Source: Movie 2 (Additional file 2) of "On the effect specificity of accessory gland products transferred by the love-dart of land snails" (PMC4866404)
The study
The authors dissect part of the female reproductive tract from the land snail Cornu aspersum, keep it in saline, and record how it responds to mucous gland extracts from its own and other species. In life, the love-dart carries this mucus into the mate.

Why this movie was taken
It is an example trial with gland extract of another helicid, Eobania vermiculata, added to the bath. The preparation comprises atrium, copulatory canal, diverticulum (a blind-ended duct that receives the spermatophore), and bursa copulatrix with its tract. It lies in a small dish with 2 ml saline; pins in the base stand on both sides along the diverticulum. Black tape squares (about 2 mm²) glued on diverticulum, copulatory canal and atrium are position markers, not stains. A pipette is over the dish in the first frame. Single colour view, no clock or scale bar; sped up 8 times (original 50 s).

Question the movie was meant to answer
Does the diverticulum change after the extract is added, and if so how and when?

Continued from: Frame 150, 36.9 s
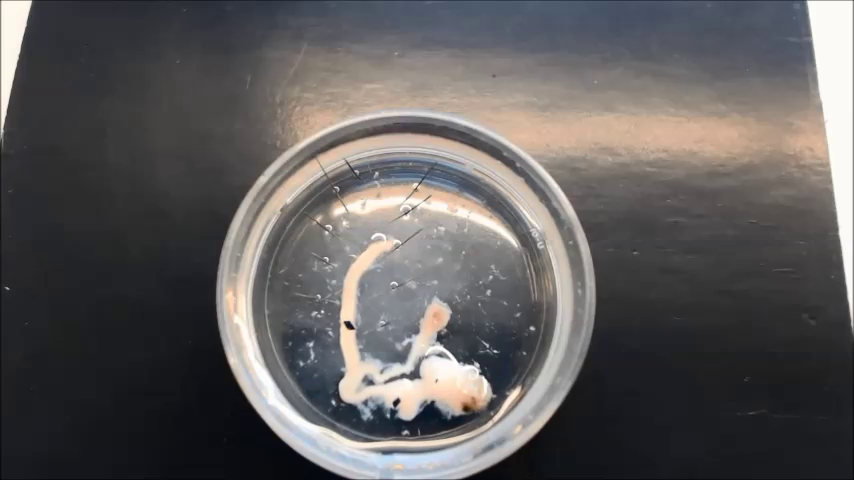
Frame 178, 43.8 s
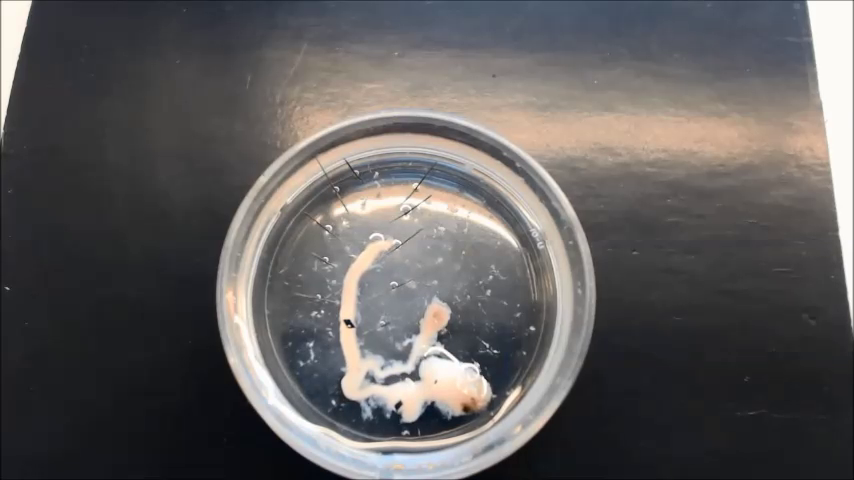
The diverticulum is still contracting slowly. Over about 55 s of real time, to roughly 350 s, it loses another 2 to 3% of its length, at about the pace of the previous minute. The fork rises and the tape follows it a little way, and the blind tip draws back along the arc, so both halves contribute. No constriction passes along its wall and nothing re-extends toward the distal pins.

The retreating tip is moving away from the pin beside it, so the pin is not what keeps the duct short; active longitudinal tone explains this better than a relaxed duct left lying in a bend. The copulatory canal is contracting too: the fork is drawn toward the atrium, and the canal's tape and side pouch shift a little. The bursa and the main body of the atrium stay put, so the late activity is centred on the diverticulum and canal. The response, if *Eobania* extract caused it, looks slow and persistent, with no return to rest that would show it is reversible.

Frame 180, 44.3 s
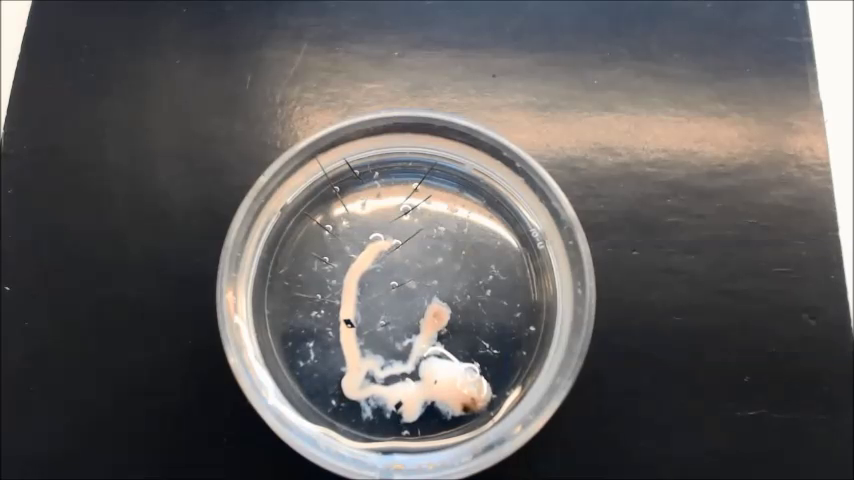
The tract did not visibly change over this interval, only about 4 s of real time, to roughly 354 s. The diverticulum holds its shortened arc, with its blind tip beside the same pin and its tape marker at the same distance from the fork, and the bursa, its tract, the canal and the atrium also stay put.

The muscle is therefore showing no twitch, fast wave or sudden release at this moment, which is compatible with the sustained longitudinal tone inferred earlier. The interval is too short to reveal slow shortening or relaxation: at the pace of the last two minutes, the duct would lose only a fraction of a percent in 4 s.

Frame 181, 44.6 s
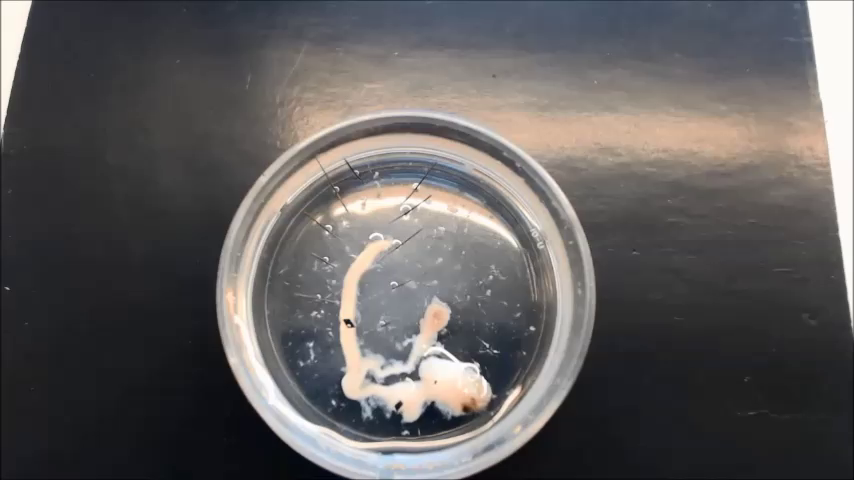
The tract did not visibly change over this interval, only about 2 s of real time, to roughly 357 s. The diverticulum keeps its shortened arc, with its blind tip beside the same pin and its tape marker at the same distance from the fork. Its wall shows no narrowing, and the bursa, its tract, the copulatory canal and the atrium hold their places.

This rules out only a sudden twitch or release at this moment. Earlier retraction took most of a minute to show clearly, so slow relaxation or further shortening would be invisible here. The stillness is compatible with sustained longitudinal tone, but equally with a duct resting passively in its bent shape, and it adds nothing on whether *Eobania* extract caused the contraction.

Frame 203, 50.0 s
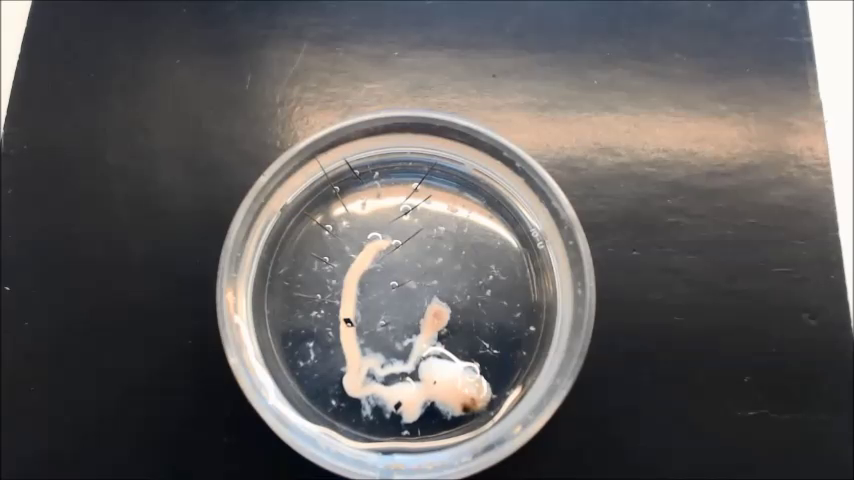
The diverticulum goes on shortening slowly to the end of the recording. Over about 43 s of real time, to roughly 400 s, its blind tip draws a little further back from the pin beside it, the fork rises further toward the tape, and the duct loses about another 2% of its length. The fork also shifts slightly more toward the atrium. The bursa and its tract hold their places, and no constriction passes along the wall.

Unlike the last two views, this interval is long enough to reveal the slow creep. Because the tip is leaving the pin, continuing active tone fits better than a relaxed duct held in a bend.

Across the trial, the diverticulum stayed quiet for some 35 to 40 s after the extract reached it, then shortened first mostly beyond the tape and later mostly toward the fork. Shortening was fastest between about 1.5 and 3.5 min, then continued slowly, reaching about a quarter of the resting length without re-extending. *Eobania* extract may therefore act on *Cornu* muscle, but one trial without a saline control cannot establish that.

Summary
This isolated sperm-receiving tract can move by its own muscle and local nerves. In life, the diverticulum takes up the spermatophore and the bursa digests what reaches it. A faint cloud, most likely the extract, appears beside the diverticulum between 0.5 and 1.0 s (4 to 8 s of real time), surrounds it by 2.2 s, and the pipette is gone by 3.7 s (30 s). The tract stays quiet until about 5 to 6 s (40 to 50 s). Then the bursa, the fork and the distal diverticulum start to creep together. The diverticulum bends toward the bursa and shortens fastest up to about 25 s (202 s), then more slowly to the end (50.0 s, 400 s), without re-extending or passing a travelling constriction.

Shortening begins mostly beyond the tape and is later strongest between tape and fork. The duct thickens somewhat and the canal's deep bend straightens. This fits a sustained contraction of longitudinal muscle, with a delay probably set by penetration of the extract. Real times assume the 50 s file runs eight times too fast.

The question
Yes, the diverticulum changes: it shortens, bends and probably thickens. Compared with 4.2 s, its length along the curve is down about 5% at 10.9 s, 6% at 12.4 s, 12% at 18.8 s, 17% at 25.2 s, 21% at 36.9 s and 25% at 50.0 s. Each value is uncertain by about two percentage points, because a curved duct is viewed from above. Onset is at about 40 to 50 s of real time, 35 to 40 s after the cloud reached the duct. The response has slowed by 4 min but has not stopped at the end.

The movie answers how and when. It cannot show alone that *Eobania* extract is the cause, since it has no saline trial. Other work supports it: in *Cornu aspersum* preparations, *Eobania* mucus shortened the diverticulum (by 9% on average at 5 min), saline let it lengthen, body-wall extracts did not shorten it, and length recovered after each trial (PMC5358325). The loss here is larger than that average.

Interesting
1. The two halves contract in sequence. The distal part loses about a sixth of its length by 18.8 s and little more for the next two minutes of real time; the basal part loses most of its share after 12.4 s and ends nearly 30% shorter. The cloud first lay beside the middle and distal duct on the bursa side, the side toward which it bends, so uneven exposure may explain this, but so may different muscle. Confidence is good for the sequence, low for the cause. Applying extract locally to each half would test it. In the companion movie with the snail's own mucus, the distal half instead bends to and fro repeatedly while tape and fork keep nearly the same spacing, so the two extracts may act differently.

2. The copulatory canal changes shape too. Its deep bend starts to rise by 10.9 s, is almost straight by 36.9 s, and the fork is then drawn toward the atrium. This could alter access to the diverticulum; contractions caused by the snail's own mucus have been proposed to ease spermatophore uptake (PMC5358325). I am confident of the change, not of its function. Dye passed through the canal of treated and saline tracts would test it.

3. The bursa moves toward the fork from about 5 to 6 s, stops by about 25 s, and its tract is thrown into a loop. Rising of the fork alone would tend to push the bursa away, so contraction of the tract is likely, though drift of the free bursa could help. Confidence is moderate. Dart mucus is known to close the entrance to this sperm-digesting organ (PMC5358325); recording the tract with dye flow would show whether that happens here.

